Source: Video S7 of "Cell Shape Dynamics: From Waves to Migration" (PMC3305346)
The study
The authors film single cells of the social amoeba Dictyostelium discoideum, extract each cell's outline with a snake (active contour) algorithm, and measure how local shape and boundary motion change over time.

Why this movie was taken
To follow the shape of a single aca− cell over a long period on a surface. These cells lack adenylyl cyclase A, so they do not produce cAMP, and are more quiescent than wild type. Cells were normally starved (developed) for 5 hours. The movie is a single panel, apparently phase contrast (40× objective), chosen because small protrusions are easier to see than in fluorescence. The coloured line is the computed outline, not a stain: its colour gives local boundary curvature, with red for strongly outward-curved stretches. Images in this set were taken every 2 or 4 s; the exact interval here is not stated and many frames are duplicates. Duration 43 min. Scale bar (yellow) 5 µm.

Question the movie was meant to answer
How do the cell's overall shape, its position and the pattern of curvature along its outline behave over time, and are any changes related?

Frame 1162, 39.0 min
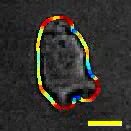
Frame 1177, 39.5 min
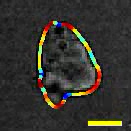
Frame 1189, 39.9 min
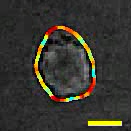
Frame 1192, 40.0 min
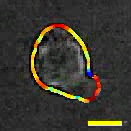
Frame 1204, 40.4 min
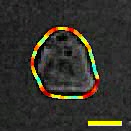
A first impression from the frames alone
A late compact state is not a return to quiescence: the cell repolarises in about a minute, whereas its first awakening took many minutes. Frames: the cell shortens from about 15.5 µm at 38.1 min to about 10 to 11 µm at 39.9 to 40.5 min, close to round, yet it throws out lobes throughout and is a large, many-cornered, leftward-pointing cell by 41.8 min. While it is compact, one notch fades in place rather than clearly drifting (40.4 min). Inference: the active cortical state outlasts the elongated shape, so roundness alone does not define quiescence, and compaction may be how the cell clears an old axis before choosing a new one. It also makes a natural reversal test of the link between elongation and moving curvature.

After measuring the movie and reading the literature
A briefly rounded crawling cell never went quiet
Late in the film a crawling amoeba shortens to a nearly round shape for under a minute while its edge keeps moving, then stretches out in a new direction; similar shortenings occur in the other three cells checked, but whether rounding helps a cell choose a new direction was not tested.

What cannot be tested comes first: the movie has no actin or Ras marker, so 'active cortical state' and any purpose of the compaction are inference. And the key comparison fails to repeat clearly in the only other cell that allows it. 

For ten minutes this aca- cell is a round, quiet disc; it then wakes and crawls. Near the end it shortens from 15.7 to 10.8 µm and its aspect ratio falls from 1.99 to 1.12 at 40.4 min, returning to 1.67 a minute later. The first reader's description is right. 

Is late roundness the same as early roundness? In this cell, by outline, no: 46 of 47 near-round frames after awakening exchange more area in 12 s than 95% of quiet frames, with a median of 0.091 against 0.032. The outline is also more often concave and its area larger. In S8 only 4 of 11 near-round frames pass that test, so I claim it for one cell only. The paper's own speed trace touches zero briefly at 40 min. 

Does rounding clear an old axis? Not shown. Three of this cell's five near-round minima involve almost no turn, and the two large turns are no rounder than simple replacement of one long axis by another predicts. Elsewhere the evidence is mixed: 7 of 13 turns of 40 degrees or more, all outside this cell, are rounder than that prediction, yet many large turns in wild-type cells never become near round. The rear curvature peak persists but shifts and weakens; granules seem by eye to stay at the rear, but measuring them through the turn was inconclusive. In S8 front and rear do relocate. 

The speed contrast is modest: 0.6 min late against 2.0 min at first awakening, and 3.5 min after another round state. The fading notch is a stationary shoulder of one retracting lobe. 

The likeliest account is ordinary pseudopod replacement: lobes appear right, left, right and left until one wins. Similar minima occur in all three other movies opened; 9 of 14 across the four accompany turns of 40 degrees or more. The paper plots this very dip and rebound in Fig 4 without discussing it. Maeda et al. describe elongation and re-extension across the long axis, and Bosgraaf and van Haastert the pseudopods that steer turns. What remains is a one-cell caution that roundness is a poor proxy for quiescence.

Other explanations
1) Compaction clears the old axis before a new one is chosen. AGAINST in S7: 3 of its 5 near-round minima have axis changes of only 1-14 deg; its two large turns are no rounder than replacing one long axis by another predicts (1.10 measured vs 1.03; 1.08 vs 1.02). Across movies, large turns (>=60 deg within 2 min) often avoid near-round shapes (median minimum AR S3 1.43, maximum 2.15; S1 1.50; overlapping windows). FOR: 7 of 13 turns >=40 deg in the 4 movies are rounder than that geometric prediction by more than 0.1 (S8 2/2, S3 4/6, S1 1/3, S7 0/2) and the rear peak does weaken. Likelihood 0.15. 
2) Interrupted return toward quiescence. AGAINST: edge motion, concavity and area. S8 leaves it less closed. 0.04. 
3) Tracking or gain artefact. AGAINST: raw frames, timing of gain steps. 0.01. 
4) A cue from a neighbour sets the new direction. Neighbours come into view at 42-43 min, after the turn; not testable. 0.05.

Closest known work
Nearest: PMC2581918 Maeda 2008 (opened passages): starved and vegetative Dictyostelium switch spontaneously between elongation, rotation and oscillation, the last being extension and re-extension perpendicular to the long axis in ~2.5-3.5 min cycles. Same kind of shape change; no comparison of round states before and after first polarisation. That comparison, in one cell, is all that is left as new. 
PMC3305346 (opened; source): same dip plotted, not discussed. 
PMC2668753 Bosgraaf 2009 (opened passages): split pseudopods at ~60 deg with one branch lost, de novo pseudopods that change direction; no aspect-ratio account. 
PMC7465517 van Haastert 2020 (opened passages): polarity-axis memory with a contractile rear cortex. 
PMC8595366 (opened passages): stimulated HL60 neutrophils reverse in several steps; strong rear is refractory; other cell type. 
PMC2920832, PMC12088397 (abstract only): pseudopod turning and competition.

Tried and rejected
Generalising activity in round cells: S8 gave 4 of 11 frames, so narrowed to S7. 'Clearing the old axis': not supported in S7, partly favoured by depth of shape minima in S8 and S3. Granule tracking as proof of a kept rear: inconclusive at 40.7-42.4 min, claim lowered to 'by eye plus curvature'. 'Awakening took many minutes': 2.0 min from matched AR, 1.2 min in S8; another round state took 3.5 min. Band motion stopping at the minimum: one notch only, and the paper reports side peaks on adherent cells as stationary on the substrate. Could not be run: cortical reporters; substrate-frame speed (taken from Fig 4B). Also noted: S3 is elongated but nearly still at 3-6 and 8-11 min (0.06-0.08 vs 0.26 later), so elongation does not define activity either.

